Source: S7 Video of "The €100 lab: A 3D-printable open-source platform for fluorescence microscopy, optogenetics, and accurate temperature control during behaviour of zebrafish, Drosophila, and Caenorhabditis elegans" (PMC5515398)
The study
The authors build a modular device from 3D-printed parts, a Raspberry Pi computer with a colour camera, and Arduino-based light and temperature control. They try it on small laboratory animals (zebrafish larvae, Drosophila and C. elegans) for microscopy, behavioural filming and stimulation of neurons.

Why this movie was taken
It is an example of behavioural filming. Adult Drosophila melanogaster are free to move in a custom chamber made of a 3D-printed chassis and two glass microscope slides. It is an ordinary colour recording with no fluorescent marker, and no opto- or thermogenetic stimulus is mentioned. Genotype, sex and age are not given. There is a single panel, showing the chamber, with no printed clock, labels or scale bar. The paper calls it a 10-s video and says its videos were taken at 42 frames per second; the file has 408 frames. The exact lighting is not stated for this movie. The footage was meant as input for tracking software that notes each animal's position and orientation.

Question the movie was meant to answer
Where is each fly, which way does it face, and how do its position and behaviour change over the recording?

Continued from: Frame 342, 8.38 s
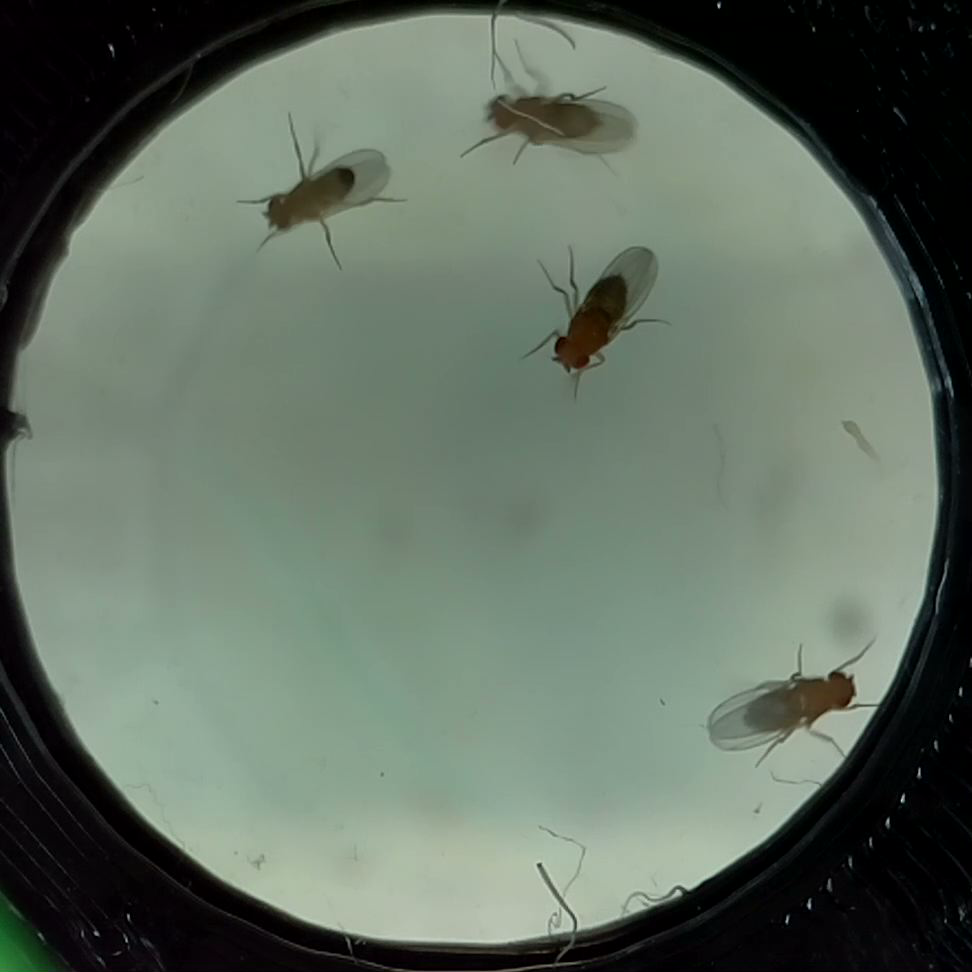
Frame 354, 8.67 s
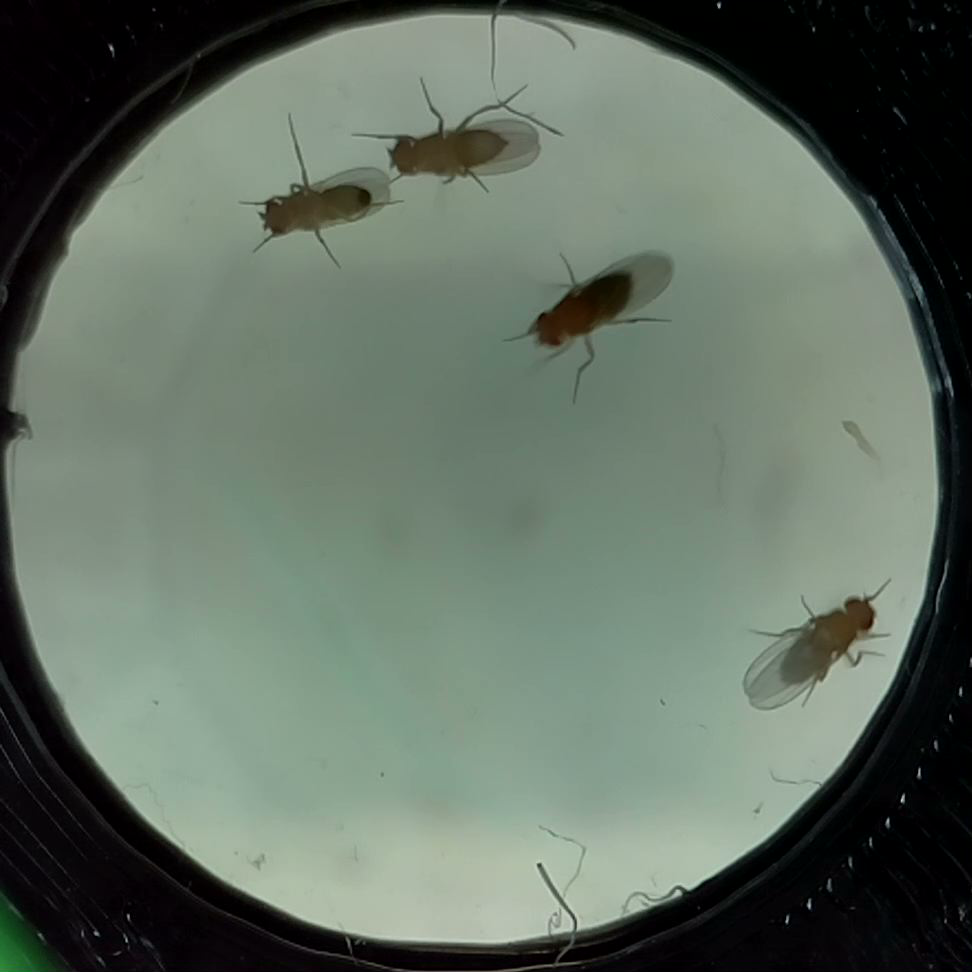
A second close encounter forms as the former groomer catches up with the possible male from behind. The male has halted, pivoting only about 10° over planted middle feet, and it stopped before the other fly reached it, so contact did not cause the pause. The former groomer walks about two-thirds of a body length along the wall's curve, leaving the fibre in place behind it. It then nearly stops after 8.62 s with a foreleg at the male's wing tips. Touch or sight of the male may have interrupted its walking, and foreleg taste bristles could sample him, though contact is unconfirmed. Neither fly extends a wing.

The righted fly first turns slightly one way while reaching out a foreleg, then swings about 30° back, mostly between 8.57 and 8.62 s. A foot on each side keeps nearly the same place, suggesting a fast pivot over planted legs. The fly at the wall turns about 25° and advances 0.4 body length, confirming that its pause gave way to wall-following.

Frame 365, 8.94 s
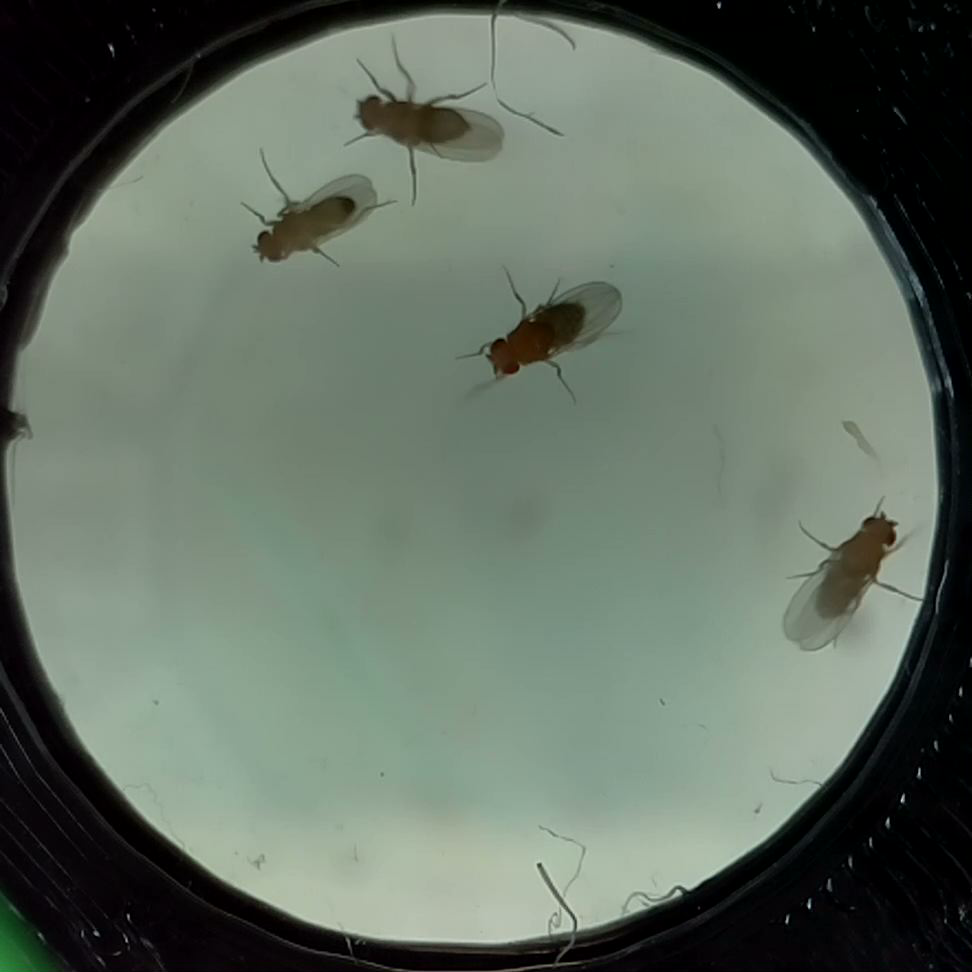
The second encounter ends, again without wing extension or lunging. The former groomer turns about 20° wallward, mostly between 8.80 and 8.89 s, and steps clear by about 0.3 body length. Only around then does the possible male pivot about 15° the other way, along the wall's curve, over a planted inner middle foot. He may be responding to its movement, or simply resuming a spontaneous course.

The fly following the wall shows one complete step: its wall-side middle foot holds its place from 8.67 to 8.80 s, blurs in swing near 8.85 s, and is planted against the edge by 8.89 s. Swing is thus shorter than about 0.1 s, while the body advances roughly half a body length and turns about 15° along the wall. Leg circuits in the ventral nerve cord probably end stance once the body has passed the foot and load falls.

The righted fly advances about 0.4 body length past a middle foot that stays planted throughout, so its pivot has given way to slower walking with long stance.

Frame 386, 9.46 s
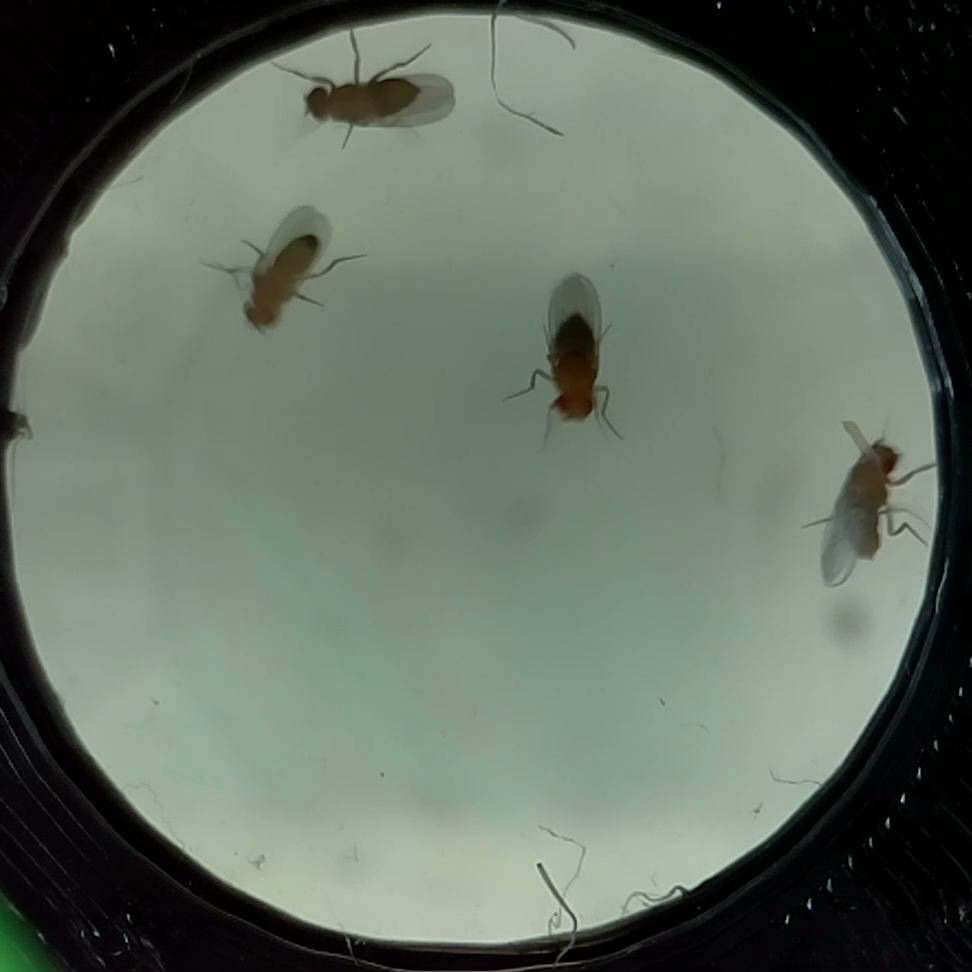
The fly following the wall now tilts against it, apparently transferring weight from glass to edge. It advances about 0.4 body length, then rolls after 9.29 s: its abdomen shows in profile, its wings lie toward the arena, and most visible legs reach wallward, while one inner hind foot stays on the glass. This resembles the other fly's wall tilts that preceded lurches; here it looks like controlled bracing, although a slip is possible. Its head reaches the debris without displacing it.

The righted fly pivots about 60°, mostly by 9.12 s, then stops from about 9.29 s with its forelegs spread. Its thorax shifts only about a quarter body length, so steering and forward drive are largely separable.

The former groomer steps about a third of a body length, its forward legs reaching the edge, and turns nearly 20° along it late. The possible male holds his heading until 9.39 s, then swings about 30° inward by 9.46 s. These nearly coincident turns could be a response to a neighbour, but contact is not visible.

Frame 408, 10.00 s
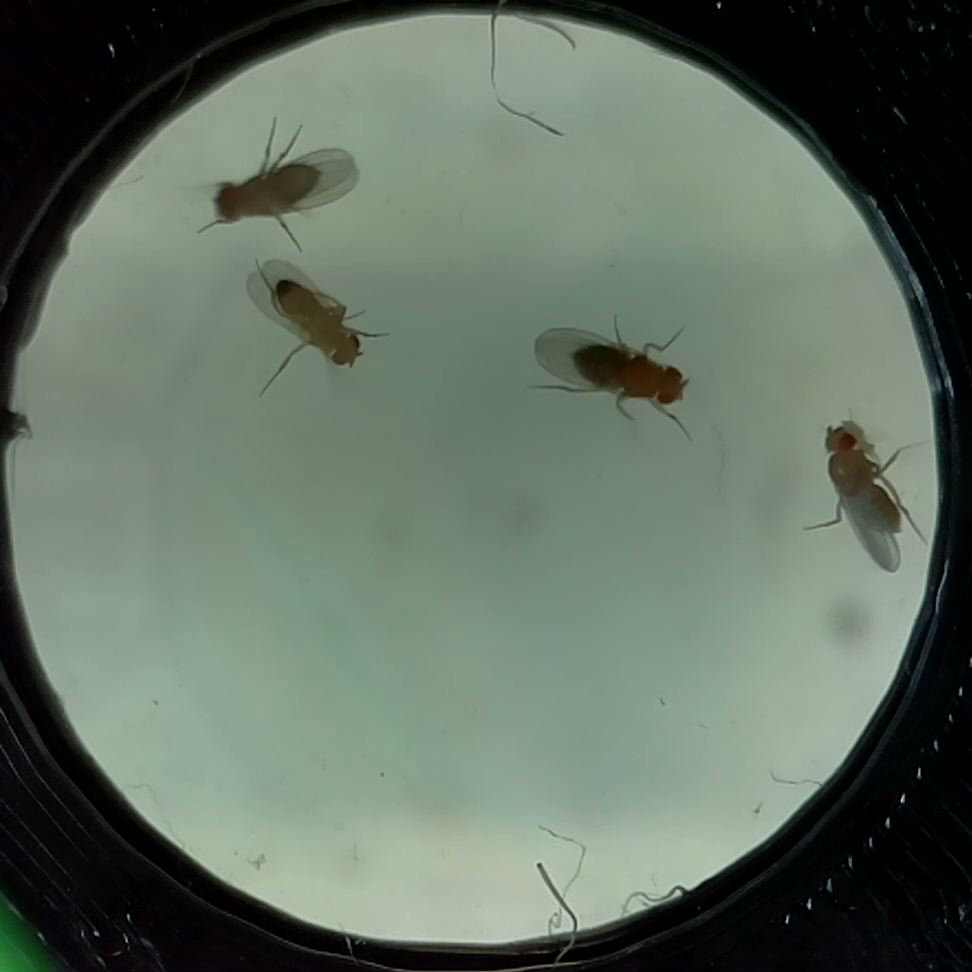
The possible male and the former groomer meet a second time, and he turns away, again without wing extension or lunging. He rotates steadily by about 75° between 9.56 and 10.00 s, moving about a third of a body length inward with his wings slightly parted. The former groomer's foreleg reaches his wing tips only near 9.73 s, so touch did not start his turn; sight of the approaching fly or a spontaneous command could have. Both show their undersides and so probably share one glass, which makes real contact more plausible than in the encounter with the righted fly. The former groomer continues about 0.8 body length past him, veering some 30° inward and then about 15° back along the edge.

The righted fly turns about 25° by 9.63 s, pauses, then swings about 40° after 9.83 s, probably under a fast descending steering burst.

The tilted fly almost stops, swings about 40° inward, and rolls further, with its wings nearly edge-on by about 9.8 s and its body still in side view at the end. One inner hind foot keeps its place on the glass while the other legs reach wallward, so this remains steady bracing rather than a lurch. Its head and moving forelegs overlap the debris, which shifts slightly wallward, so the fly probably nudged it.

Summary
Four adult *Drosophila* explore by walking in bursts. In other work, descending neurons set starting, stopping and turning, and leg circuits in the ventral nerve cord produce the steps. Here the flies turn mostly by re-placing feet or pivoting over planted legs, and vision and leg touch probably guide them. Two show their undersides and two their backs, so they probably walk on both glasses.

All begin in the outer part of the arena. The small, possibly male fly reaches the wall at 0.64 s and follows it, is held up near a fibre around 5-6 s, then reverses its course by turning through the wall side (6.6-7.9 s) and moves inward by 10.00 s. A second fly lurches and rolls three times (about 0.2, 1.55 and 3.56 s), rights itself by about 4.1 s, probably grooms head and then hind body, and stays inside the arena. A third probably grooms until 2.33 s, walks to the wall, reverses, and meets two others (6.58-7.42, 8.62-8.94 and about 9.73 s). The fourth drags a thin fibre until about 4.5 s, circles inward in one long turn, reaches the wall at 7.76 s, follows it, and braces in a tilted posture from 9.29 s. No sustained flight, wing-extension song or lunging was seen.

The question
The movie answers this clearly for position and heading, and partly for behaviour. All four flies can be followed in every frame: 0.00, 3.32, 5.53, 8.16 and 10.00 s show each body axis, with head and wings giving direction. Three flies change regions widely. The righted fly follows the edge early, then stays interior after 4.30 s, so edge preference is real but not absolute. Walking, pausing, turning and righting are readable between frames. Grooming, foot contact, sex and which glass a fly stands on are mostly inferred from one view. Tilted or profile postures (0.22-0.42, 1.45-1.7, 3.59-4.0 and 9.29-10.00 s) could mislead a tracker. Four flies and 10 s cannot establish typical behaviour.

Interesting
1. Wall contact is often followed by a pause, then a turn along the edge (3.32-3.59, 5.06-5.53 and 7.76-8.38 s). Leg or head touch could stop walking and select a turn. I am moderately sure of the sequence, but not of the cause, since the flies may see the wall. Filming in darkness under infrared light, or silencing leg touch neurons, would test it.

2. One fly lurches near 0.2, 1.55 and 3.56 s, and takes about 0.2, 0.2 and 0.5 s to get its back or feet into place again. At least the last two began from a tilt with the legs toward the wall. This could be a foothold problem at the edge between surfaces, or a weak leg; another fly tilts there without lurching. I am fairly sure of the righting but unsure of the cause. Side-view filming, repeated with other flies and a textured wall, would separate these.

3. Close encounters end without visible courtship or aggression. Brief foreleg sampling may have rejected the partner, or the flies may simply have been passing. In the first, the two flies were probably on opposite glasses, so touch may have been impossible. My confidence is low because contact and sex are unconfirmed. A single-layer chamber, sexed pairs, longer filming and foreleg taste mutants would help.

